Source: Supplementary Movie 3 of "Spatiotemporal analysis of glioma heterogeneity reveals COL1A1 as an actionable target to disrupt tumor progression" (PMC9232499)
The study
The authors examine how cells are arranged and move inside high-grade gliomas, using mouse glioma models and human tumour tissue, and combine histology, gene expression analysis and live imaging of tumour slices and of living mice.

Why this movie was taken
It is one of four movies (1 to 4) of the tumour core in cultured brain slices. Mouse NPA glioma cells (activated NRAS-G12V, with shRNA knockdown of P53 and Atrx) were implanted in the brain of C57BL/6 mice. After 19 days the brain was cut into 300 µm slices, kept alive in culture and filmed on a laser scanning confocal microscope at 37 °C. Tumour cells express GFP (green); host cells are not labelled, so dark areas are not necessarily empty. No drug or knockdown of another gene is described for this movie. One panel, one channel, with black bars at the sides. One image every 10 min for 293 cycles, about 49 h. No clock or scale bar is printed; the scale of this movie is not stated.

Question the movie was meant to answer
Do glioma cells within the tumour core move, and if so, how do their speed, direction and arrangement compare between different areas of the field?

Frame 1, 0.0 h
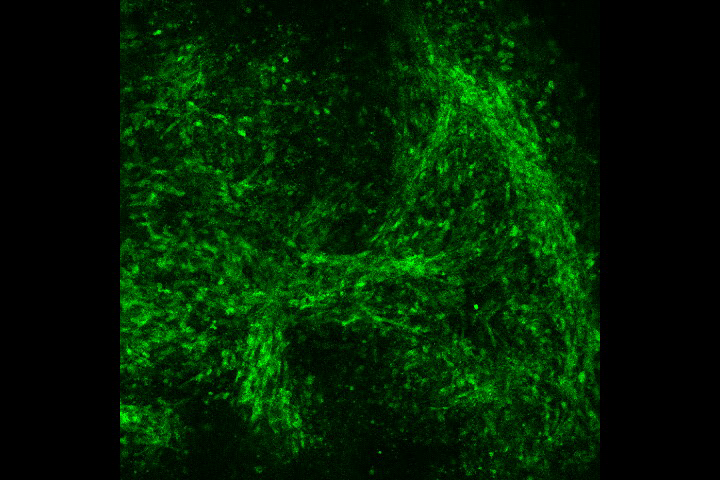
This is a living slice of mouse glioma, in which GFP-expressing tumour cells share the tissue with unlabelled host cells, probably including vessels, microglia, macrophages and glia. Activated NRAS drives growth signalling, p53 knockdown weakens the checkpoints that would halt or kill such cells, and Atrx knockdown disturbs chromatin maintenance. Glioma cells generally move by extending actin-rich processes, gripping matrix or neighbours and pulling the cell body forward. Where elongated cells are crowded, contact between neighbours can align them, and aligned cells may travel together. The slice keeps this local architecture but has no blood flow, so the movie tests whether core cells move, and whether speed and direction differ between areas.

The tumour is already unevenly organised. Elongated cells pack side by side into a long, curving bundle, which meets a thinner bundle at an apex; a transverse band and a short, dense bundle of spindle cells lie beyond. Between the two converging bundles, cells are sparser and less uniformly aligned, and rounder, more separate cells lie along the long bundle's outer flank. The dark regions may hold host tissue, necrosis or tumour cells outside the focal plane. Alignment gives these cells a shared axis, but a single frame cannot show whether they move, or which way along it.

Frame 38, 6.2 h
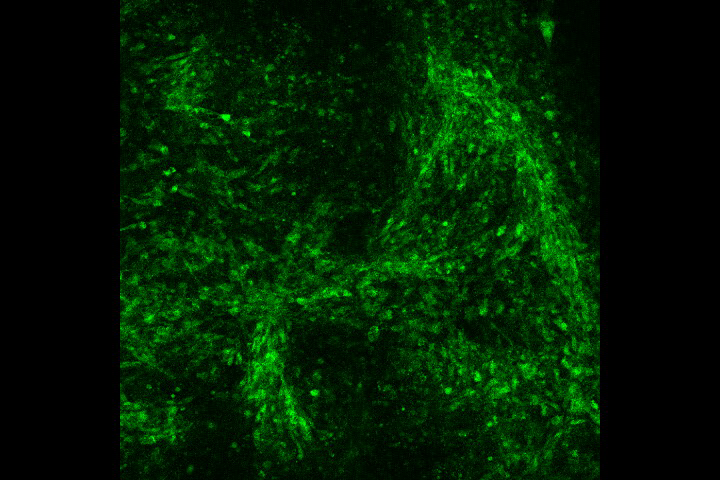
The core is remodelling while its large-scale layout holds: both converging bundles, the transverse band and the short spindle-cell bundle are all still present after six hours, but the cells composing them have rearranged. The long bundle has loosened most. Its middle stretch has narrowed and its far stretch has become patchier, while the apex has broadened, with cells now filling the sharp notch between the bundles. This uneven change suggests that cells are moving within and between streams; the whole slice slides together by less than half a cell width in the first two hours and then stops, so drift cannot account for it. Cells leaving the focal plane could also thin a bundle, and the crowded cells cannot be followed singly here, so direction along the streams remains unresolved.

The short bundle keeps its alignment, and its far end splays into a clearer strand. Beyond the long bundle's outer flank, a faint, irregular cell is already present in the first hour. It thickens and brightens by about 4 h with fine processes at both ends, withdraws some of them, then tapers and starts moving quickly along the tumour's outer side at 6 h, probably through cytoskeletal remodelling, though focal change may contribute to its brightening.

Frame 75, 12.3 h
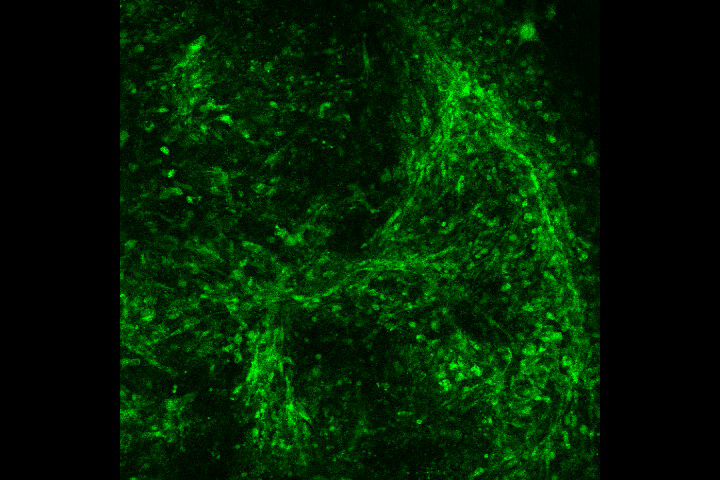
The core is sorting into tighter streams and pockets of rounder cells. The long bundle's outer stretch, which looked patchy at 6 h, has become a slender, nearly continuous stream, and the transverse band is now finer and more fibrous. Elongated cells are probably aligning by contact and sliding along one another, perhaps guided by matrix or vessels, which are unlabelled. The thinner converging bundle widens near the apex but tapers to a narrow strand where it approaches the transverse band, while the short bundle loosens into separate strands.

On the long bundle's inner side, rounded cells become a conspicuous cluster from about 10 h and stay grouped through 12 h. Mitosis usually lasts only about an hour, so division alone is unlikely to explain it; weak adhesion to matrix, stress, or cells entering the focal plane are possible.

The large outer-flank cell does not vanish: it travels several cell widths within an hour and leaves past the edge of the field by about 7 h. A similar cell, perhaps the same one, comes in over that edge by about 10 h, trailing a thin process and spreading others ahead, then becomes more compact by 12 h. It far outpaces the crowded cells, so motility differs sharply between the bundle and its surroundings. Direction along the streams remains unresolved.

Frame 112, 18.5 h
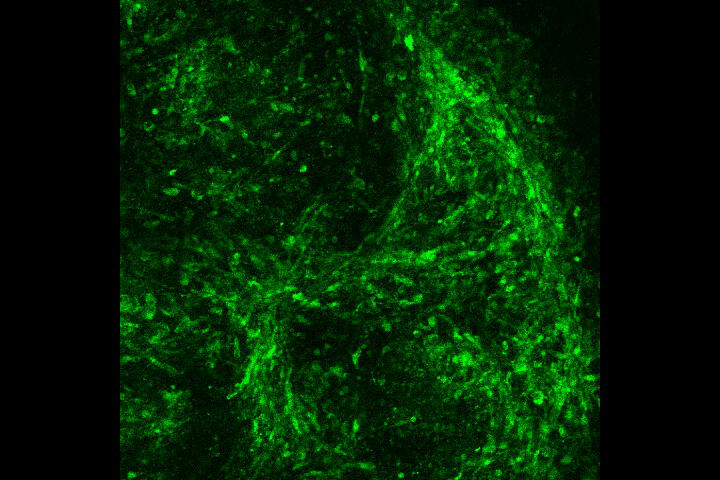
The tumour core keeps its network of streams while the tissue begins to draw together. From about 13 h the long bundle, with cells on both its flanks, shifts toward the sparse area by roughly one cell width every ten hours, while sparse-area cells hardly move. This gradient is not whole-slice drift; pulling by the cells or slow deformation of the slice could cause it.

On the long bundle's inner side, a cell-poor pocket is sharply bounded by rounded cells at 13 to 15 h, then partly fills with short, variably oriented cells by 17 to 18 h. Tumour cells have probably moved in from its rim, although cells rising into focus could look similar. Beside it, the rounded-cell cluster loses its discrete outlines from about 14 h and becomes an irregular patch. Rounding there was therefore probably transient for many cells, which argues against wholesale death, though I cannot follow individuals.

The streams also change: the long bundle's slender stretch broadens, the thinner converging bundle now reaches the transverse band, and elongated cells extend that band toward the long bundle. The large outer-flank cell turns back and leaves the field by about 13 h. By contrast, an elongated cell near the apex brightens from about 15.5 h and then shortens almost in place.

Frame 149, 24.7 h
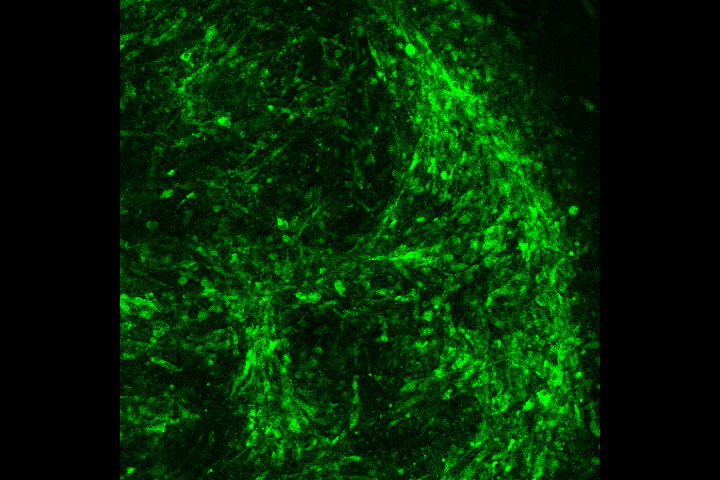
Elongated cells are spreading stream-like order into looser parts of the core. In the sparse area on the far side of the thinner converging bundle, short, scattered cells give way from about 22.7 h to longer, roughly parallel strands, and a fine strand becomes clear beside the apex by 21.7 to 23.7 h. Near the long bundle's inner side, the patch is still mostly rounded or short cells at 19.5 to 20.5 h, but by 24.7 h it contains slanting cells. Local contacts probably propagate this alignment as protrusions extend, although newly focused cells could contribute.

Several bright cells in the sparse area barely move while their surroundings change, so slice drift cannot explain the remodelling. The apex cell also stays put; it is compact from about 19 h and keeps that form. A cell outside the long bundle rounds up by about 20 h and stays round for at least four and a half hours without visibly dividing, too long for an ordinary mitosis. Meanwhile the link from the transverse band to the short bundle thins, suggesting that such connections are reversible. The long bundle keeps drawing inward, and its cells shift along its axis as well as across it, apparently both toward and away from the apex, although crowding makes single cells hard to follow.

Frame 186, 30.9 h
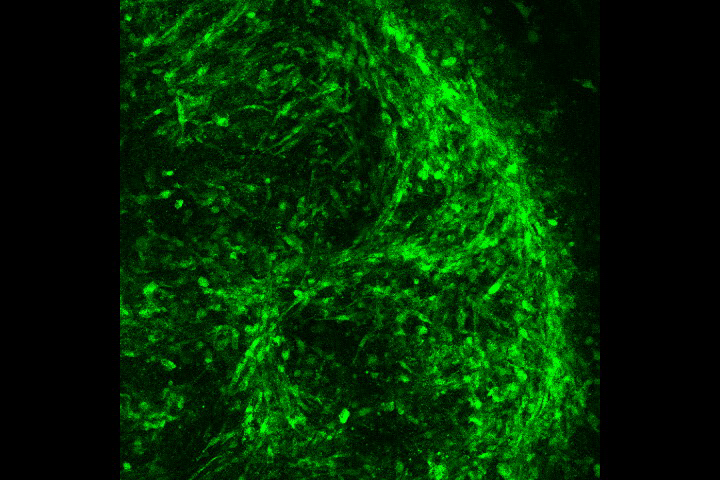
The core rebuilds a connection it had lost and spreads alignment further. Tumour cells extend the transverse band toward the short bundle, re-forming a slender bridge by 27.7 h that persists to 30.9 h, so these links dissolve and reform over hours. The band's other end thickens into a broader junction with the long bundle, whose lower stretch goes from loose and patchy to a continuous strand along its outer flank by about 28 to 30 h. Neighbours are probably recruiting one another into line.

Across the sparse area, more cells lie parallel, and elongated cells fill the gap beside the apex from 28.9 h, through migration or entry into focus.

Below the junction, a long, thin process at 29.9 h gives way to a thick cell body with a fine tail on the same axis at 30.9 h, consistent with a soma moving into its leading process. One sparse-area bright cell still barely moves. The apex cell stays compact until about 27 h; afterwards a bright, elongated body beside its place lies along the long bundle, perhaps the same cell rejoining the stream. The long bundle continues to converge on the sparse area at about one cell width every ten hours, carrying its cells inward, while movement along its axis shows no clear single direction.

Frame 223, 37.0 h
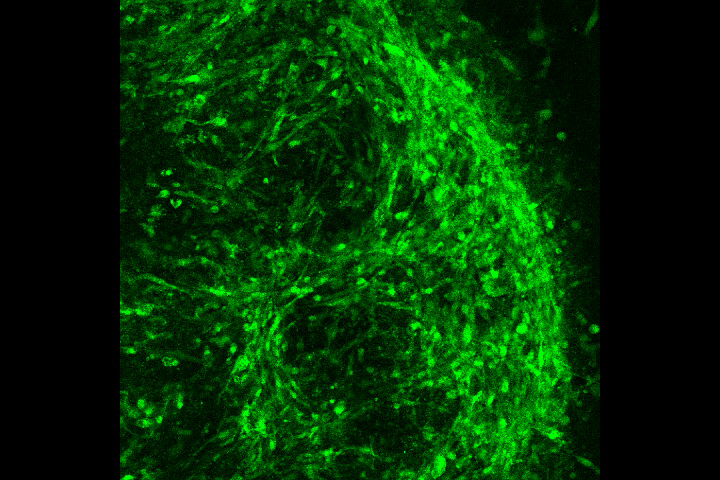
The core is trading its sharpest streams for a broader cell mass beside the long bundle, while new alignment forms elsewhere. From about 33 h, the transverse band's junction loses its distinct outline as short, mixed-orientation cells fill the space along the long bundle's inner side. Arriving cells may outnumber those aligned by contact, and continuing inward convergence of the tissue, division or entry into focus could add cells. By 37 h the thinner converging bundle's curved tip has also broken up.

Below the junction, the thick cell keeps advancing along its process by about two cell widths until 33 h, shortens and pauses until about 35 h, then lengthens on an axis nearly parallel with the long bundle and advances again, away from the apex, by 37 h. This start-stop motion fits the saltatory movement described for infiltrating glioma cells, in which actomyosin contraction brings the cell body forward behind a leading process (PMC5293275), but one cell cannot establish the stream's direction.

At about 32 to 33.5 h a thin strand crosses the cell-poor pocket from the long bundle's inner side and then fades. From 34 h a slender strand continues the bridge beyond the short bundle, aligned cells increasingly rim the pocket, and branched or spindle cells become visible beyond the long bundle's outer flank. Several sparse-area cells still stay put.

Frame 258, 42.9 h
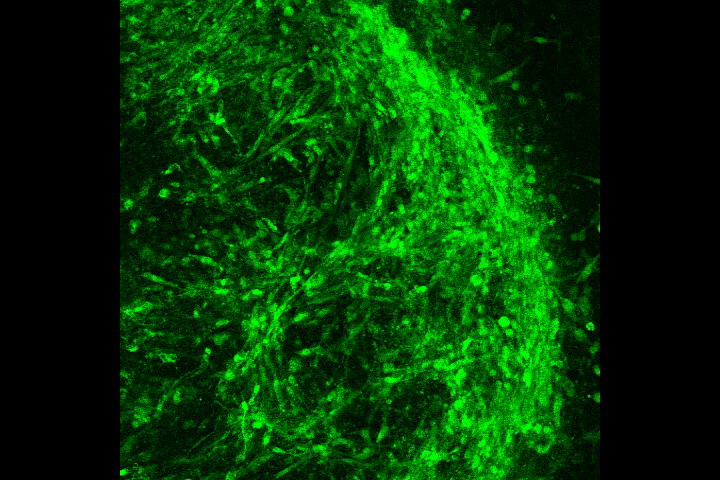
The core restores a stream that had seemed to dissolve. By 38 h tumour cells again form a slanting band from the long bundle's inner side to the short bundle, and by 42.9 h the two make one nearly continuous arc. Its rapid return suggests local realignment of cells already present rather than long-distance arrival.

A side branch forms again across the cell-poor pocket, close to where a strand faded some hours earlier. On the long bundle's lower inner flank, a thin, bent process is clear by 40 h, and a thicker strand crosses the pocket by 41.9 h, before becoming patchier. Cells probably follow early protrusions, though refocusing could contribute.

The long bundle's outer part becomes denser and smoother, while spindle cells multiply beyond it. There, one cell pushes a branched process away from the bundle, and its body follows by two to three cell widths between 41.5 and 42.9 h, so at least some cells migrate outward individually, about ten times faster than the crowded cells. Within the bundle, a round cell creeps inward without visibly dividing, at about the pace of the tissue around it, so it is probably carried rather than crawling; a round cell outside barely shifts. Movement along the bundle itself still shows no clear single direction.

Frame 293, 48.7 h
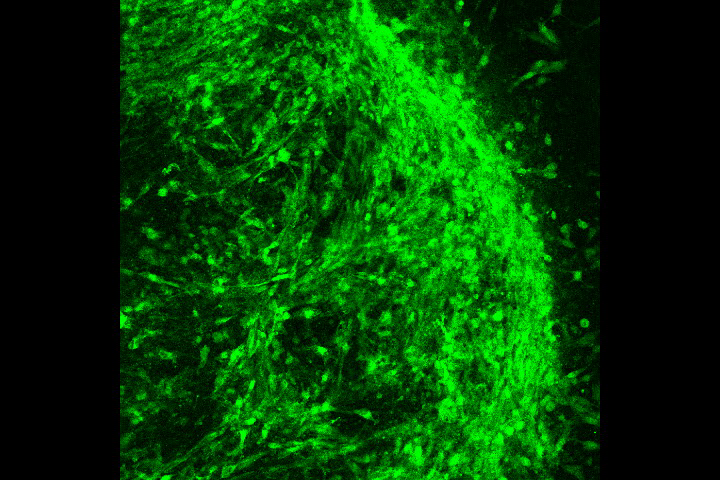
The core keeps turning over its local links while the long bundle persists as its dominant stream; the thinner bundle is no longer distinct. The side branch across the cell-poor pocket sharpens into a thin, continuous strand by 44.9 h, thickens by 46.7 h, is still clear at 48 h, then loses its outline by 48.7 h. From 45.7 h, cells at its root form a strand parallel to the long bundle, and one extends a forked process toward the apex by 47.7 h. Contact with the bundle is probably realigning them, though focal change may contribute.

Beyond the outer flank, a cell moves out to meet a branched neighbour at about 44 h. One of the pair then withdraws its processes, stays a bright sphere from 45.3 to 46.8 h, becomes lobed by about 47.3 h and spreads again, with separate bodies there at 48.7 h. The time course fits mitotic rounding and division, but neighbours press against it, so two daughters are not proven.

Elsewhere, parallel cells beside the apex fan into the slanting band, while a fine strand links the sparse area to that band from about 46.7 h. The short bundle loosens. The bright cell within the long bundle is still there at 48.7 h, slightly elongated, without visible division; the one outside barely moves.

Over 49 h, core cells clearly rearrange, unevenly between areas. The long bundle's tissue converges inward, but no single direction of travel along it emerges.

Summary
Tumour-core glioma cells form a shifting network in which elongated cells probably align by contact and move along shared axes. At 0 h a long bundle and a thinner one converge at an apex, with a transverse band and short bundle beyond. By 12.3 h the long bundle's middle has narrowed to a slender stream and rounded cells cluster on its inner side; that cluster loses its outlines from about 14 h. From about 13 h the long bundle and the tissue on both its flanks converge slowly on the sparse area. Between 22 and 31 h, parallel strands spread into the sparse area, where measured alignment rises to a plateau, and the link from transverse band to short bundle thins, then re-forms by 27.7 h. By 37 h the thinner bundle's tip has broken up amid a broader cell mass; a slanting band returns from 38 h. From about 34 h spindle and branched cells become common beyond the outer flank; at least one migrates outward, and another rounds up and may divide between 45 and 48 h. By 48.7 h the long bundle is dense and continuous, but the thinner bundle is no longer distinct. GFP signal nearly doubles overall; long-followed cells themselves brighten by about a quarter over roughly 25 h, so more GFP per cell or a change of focus may account for much of the rise, with added cells possibly contributing.

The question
Core cells do move, and their speed and arrangement differ between areas. Over three-hour spans, the cells that could be followed shift about a fifth of a cell width per hour in the long bundle but only about a twentieth in the sparse area, where several bright cells hold position for most of the movie. These are low estimates, because fast cells in a crowd are lost, and without a scale they cannot be given in micrometres. Isolated cells beyond the outer flank are far faster, reaching two or more cell widths per hour. Two movements are mixed in the bundle. One is a shared inward convergence of about one cell width every ten hours, fading to almost nothing in the sparse area, so it is not whole-slice drift. The other lies along the bundle's axis: from about 12 h, cells vary more in movement along it than across it, with similar shares going toward and away from the apex. That resembles a two-way stream, a pattern that models of elongated glioma cells produce (PMC7244185), but tracking in the crowd is uncertain, so it is a tentative reading. Arrangement differs too: aligned cells in the long bundle, mixed shapes along its inner side, and loose cells in the sparse area that later align.

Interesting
First, links dissolve and return in similar places (bridge lost by 24.7 h, back by 27.7 h; band blurred by 37 h, back from 38 h; a strand across the cell-poor pocket at 32 to 33.5 h and again from 40 h). An unlabelled matrix or vessel track could guide them. The recurrence is fairly certain, the cause a guess. Label vessels and collagen, then test whether collagenase prevents re-formation.

Second, the long bundle's outer margin moves inward by up to about a tenth of the field over 49 h, and tracked cells outside it mostly shift inward too, so this is convergence of the tissue and not only tightening of the bundle. Two other core movies of this study also show slow, converging movement. Actomyosin pulling and passive deformation of the cultured slice both fit. I am fairly sure of the shift, unsure of the mechanism. Track host nuclei or embedded beads, with and without myosin inhibition, and in tumour-free slices.

Third, cells beyond the dense bundle behave differently from those inside: they extend long branched processes, move fast, and one rounds for about an hour and a half, then becomes lobed and respreads. Some cells may leave the bundle, speed up and divide in sparser tissue. I am fairly sure of outward movement by one cell, unsure of its origin and of the division. Photoconvert bundle cells, label nuclei and follow them in three dimensions.

